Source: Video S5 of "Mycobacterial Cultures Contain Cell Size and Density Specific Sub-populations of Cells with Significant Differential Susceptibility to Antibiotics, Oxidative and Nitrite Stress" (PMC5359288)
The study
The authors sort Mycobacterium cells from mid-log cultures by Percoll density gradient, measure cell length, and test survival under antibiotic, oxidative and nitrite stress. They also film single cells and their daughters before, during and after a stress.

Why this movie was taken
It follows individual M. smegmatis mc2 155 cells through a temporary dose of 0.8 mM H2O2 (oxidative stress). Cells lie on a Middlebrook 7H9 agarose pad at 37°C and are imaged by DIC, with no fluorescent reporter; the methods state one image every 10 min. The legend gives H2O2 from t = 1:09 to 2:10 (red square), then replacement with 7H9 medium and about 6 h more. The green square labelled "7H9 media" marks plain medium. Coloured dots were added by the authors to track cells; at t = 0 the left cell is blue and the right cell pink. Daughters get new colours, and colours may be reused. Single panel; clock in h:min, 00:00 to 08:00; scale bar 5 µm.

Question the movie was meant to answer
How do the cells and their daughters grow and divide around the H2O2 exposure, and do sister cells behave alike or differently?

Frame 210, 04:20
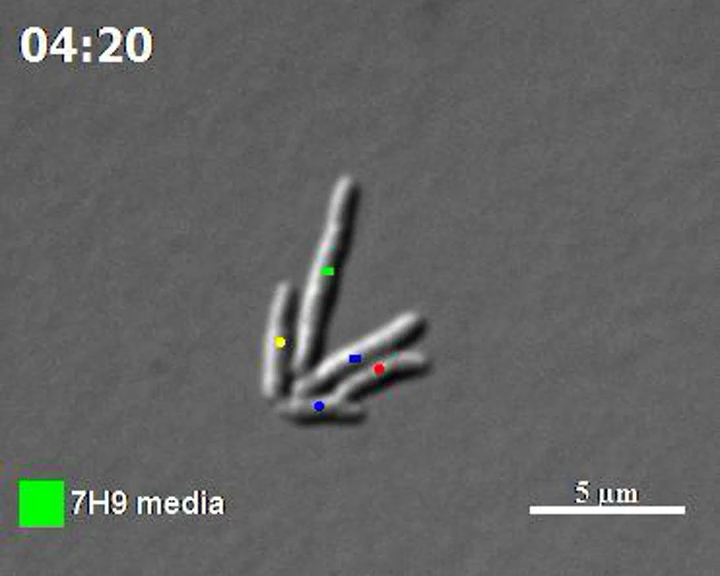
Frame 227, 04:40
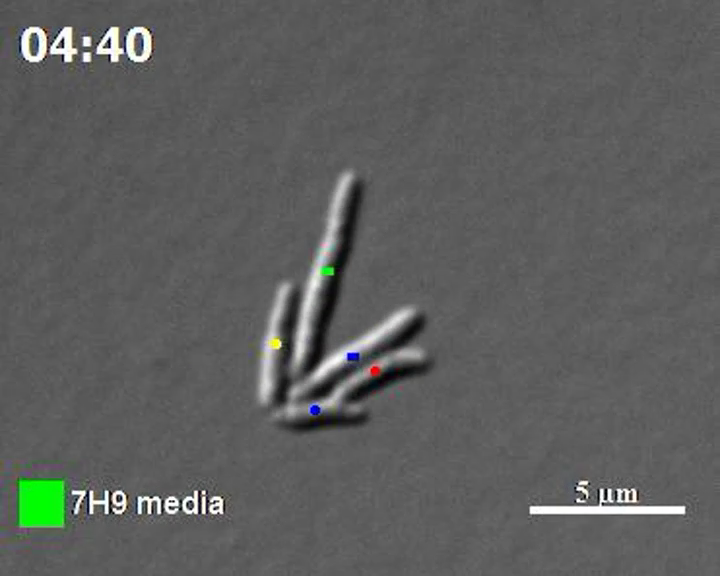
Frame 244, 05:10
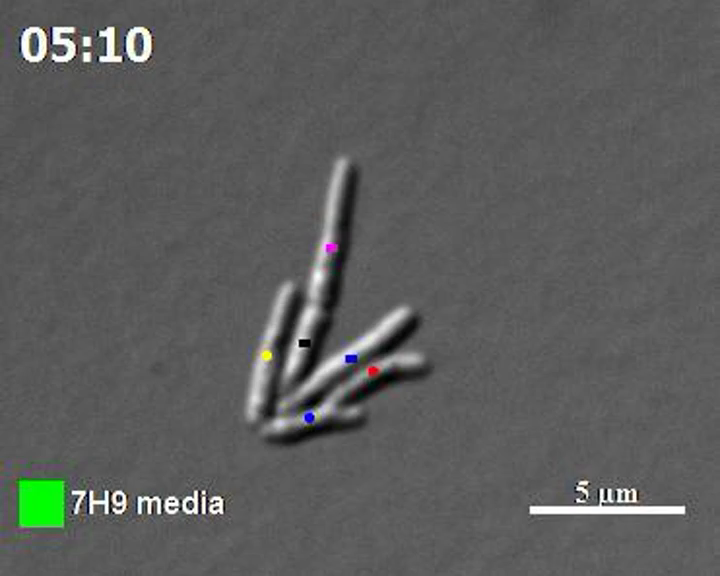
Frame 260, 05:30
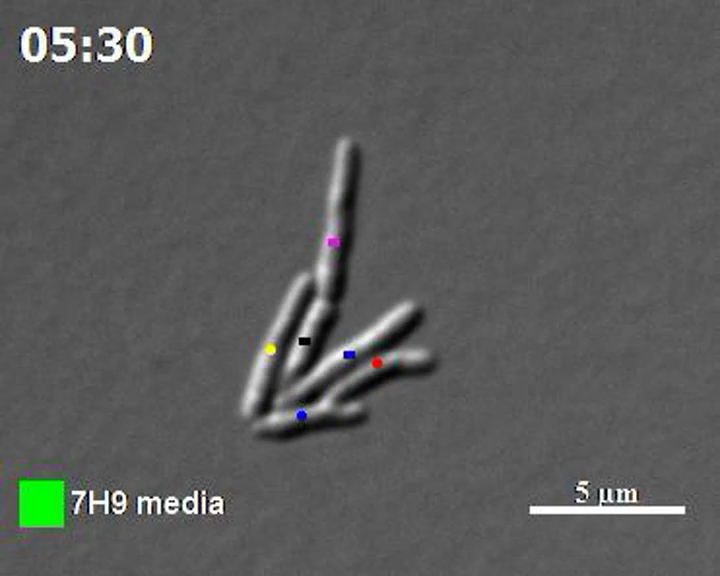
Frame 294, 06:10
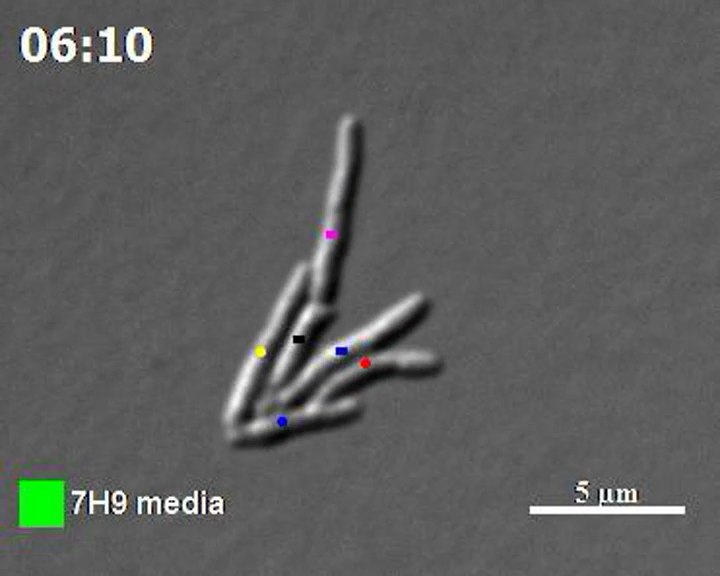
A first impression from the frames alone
Unequal sisters born after washout may divide together, while similarly unequal exposed sisters divide far apart. Frames and notes: yellow (about 3.6 µm) and blue-circle (about 2.8 µm) differ at birth by a ratio near 1.3. Yellow divides between 07:20 and 07:40. In the same interval the lower blue-circle cell gains a rounder inner end and a dark gap beside an unmarked piece at the colony base. The exposed green-square and blue-square pair had a similar birth ratio (about 4.8 to 3.5 µm, near 1.4), yet its marked divisions lie at least 80 min apart. Inference: if the unmarked division is real, birth length alone does not easily explain the delay of shorter exposed sisters, leaving room for unequal damage or pole inheritance under stress. With one pair of each kind this is only a lead, but it bears directly on the question the movie was made to answer.

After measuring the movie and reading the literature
Unequal sisters born after peroxide probably divide together
One pair of unequal sister bacteria born two hours after a peroxide pulse probably, but not certainly, divided within about 40 minutes of each other, which is what the paper's own table would lead one to expect of unstressed sisters.

The test that would settle this, a septum marker or focal stack at the colony base, cannot be run on this file. The claim also rests on one pair.

After washout, the normal-sized exposed daughter divided at 4:20 into yellow (about 3.6 µm) and blue-circle (about 2.7 µm). Yellow divides between 7:20 and 7:40 by the authors' own dots. Blue-circle is never marked as dividing, and its inner end lies in a crowded corner.

Reconstructing the DIC image shows a dot-free gap that holds position from 7:00 and deepens to about a third of the flanking signal by 7:50. Yellow's marked division produces a comparable trough that is absent beforehand. Extrapolating growth from 4:20-6:40, the rod outside the gap is only about 0.7 of the expected length, while base-to-tip length is 0.89-0.97 of it. This favours division. Three things count against it. The base piece bends into the purple-square cell without a clear free end. The outer rod is clearly shorter than the 6:40 cell only at 7:00-7:20, when the gap is shallow, and not at 7:50-8:00. Removed dots create false troughs of similar depth elsewhere. I put a real division at about 68%, with a sister lag of 0 to 40 min given the missing images.

The contrast with exposed sisters is real in the paper but hardly strengthened here. Among 13 unstressed asymmetric pairs the mean absolute lag is 33 min and 3 exceed an hour; among 13 stressed ones it is 106 min and 10 exceed an hour. The authors state this directly. But two of 13 unstressed symmetric pairs also reach 80 min, the same as the exposed square pair here, which the legend calls symmetric. Video 6's exposed sisters divide about 10 min apart with the shorter first. Fig 6C plots a post-washout pair of ratio 1.30 dividing about 20 min apart, yet Video 3's dots do not mark those divisions by 9:30.

Cause is untested: pole history is unknown, there is no damage reporter, and the recovered sisters descend from an exposed mother. Birth length predicts timing only loosely even without stress. What is left beyond the source paper (nearest known work) is one extra, uncertain post-washout pair. It fits the expected scatter and scores low.

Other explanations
1. No blue-circle division; the base piece is purple-square's lower pole or a covered body (about 32%). For: continuous bend towards purple, no clear free end, no author dot; at 7:50-8:00 the right part alone is as long as the whole was at 6:40. Against: right part alone is only 0.68-0.73 of its own extrapolated length from 7:00 to 8:00, while base-to-tip is 0.89-0.97.
2. The 80 min lag of the exposed square pair is normal spread (about 50%). For: unstressed symmetric pairs reach 80 min in 2 of 13, unstressed asymmetric pairs 63-76 min in 3 of 13; the legend classes this pair as symmetric. Against: above all 13 stressed symmetric pairs in Fig 7E (maximum 70, which may be this very pair; inference).
3. Pole age or unequal damage sets the lag: untested; pole history unknown and no reporter.
4. Size control: shorter newborns need longer. Only loosely supported in general (r = -0.354) and untested here.

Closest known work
Nearest: PMC5359288 (source, opened). Same: stressed versus unstressed sister lags, 13 pairs per class. Left as new: only one unplotted post-washout pair from an exposed mother, with an uncertain division.
PMC5506092 (passages opened): birth length and interdivision time weakly linked in M. smegmatis on glycerol (r = -0.354); no peroxide.
PMC5871693 (passages opened): review of unequal mycobacterial sisters and size control; no post-washout pairs.
PMC8151439 (passages opened): restates differential susceptibility of unequal sisters; different question.
PMC4694651 (abstract only): polar aging under acid stress in E. coli.

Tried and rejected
Blue-circle troughs at x 289-322 rejected as septa: they lie at dots or where the red cell crosses; the free minimum search was replaced by a fixed window, which still picked a dot at 6:30-6:40. Yellow troughs at 88-97 px before 7:40 are dot artefacts. My earlier statement that all neighbours grew is withdrawn: I measured only two tips, which moved outward from x 437 to 494 and 450 to 508 between 6:30 and 8:00, and tip motion includes colony spreading. Matching this movie's pairs to Fig 7D/E rows gave no unique answer. Video 1 has no visible clock as decoded. Video 2 (rifampicin) was not opened.

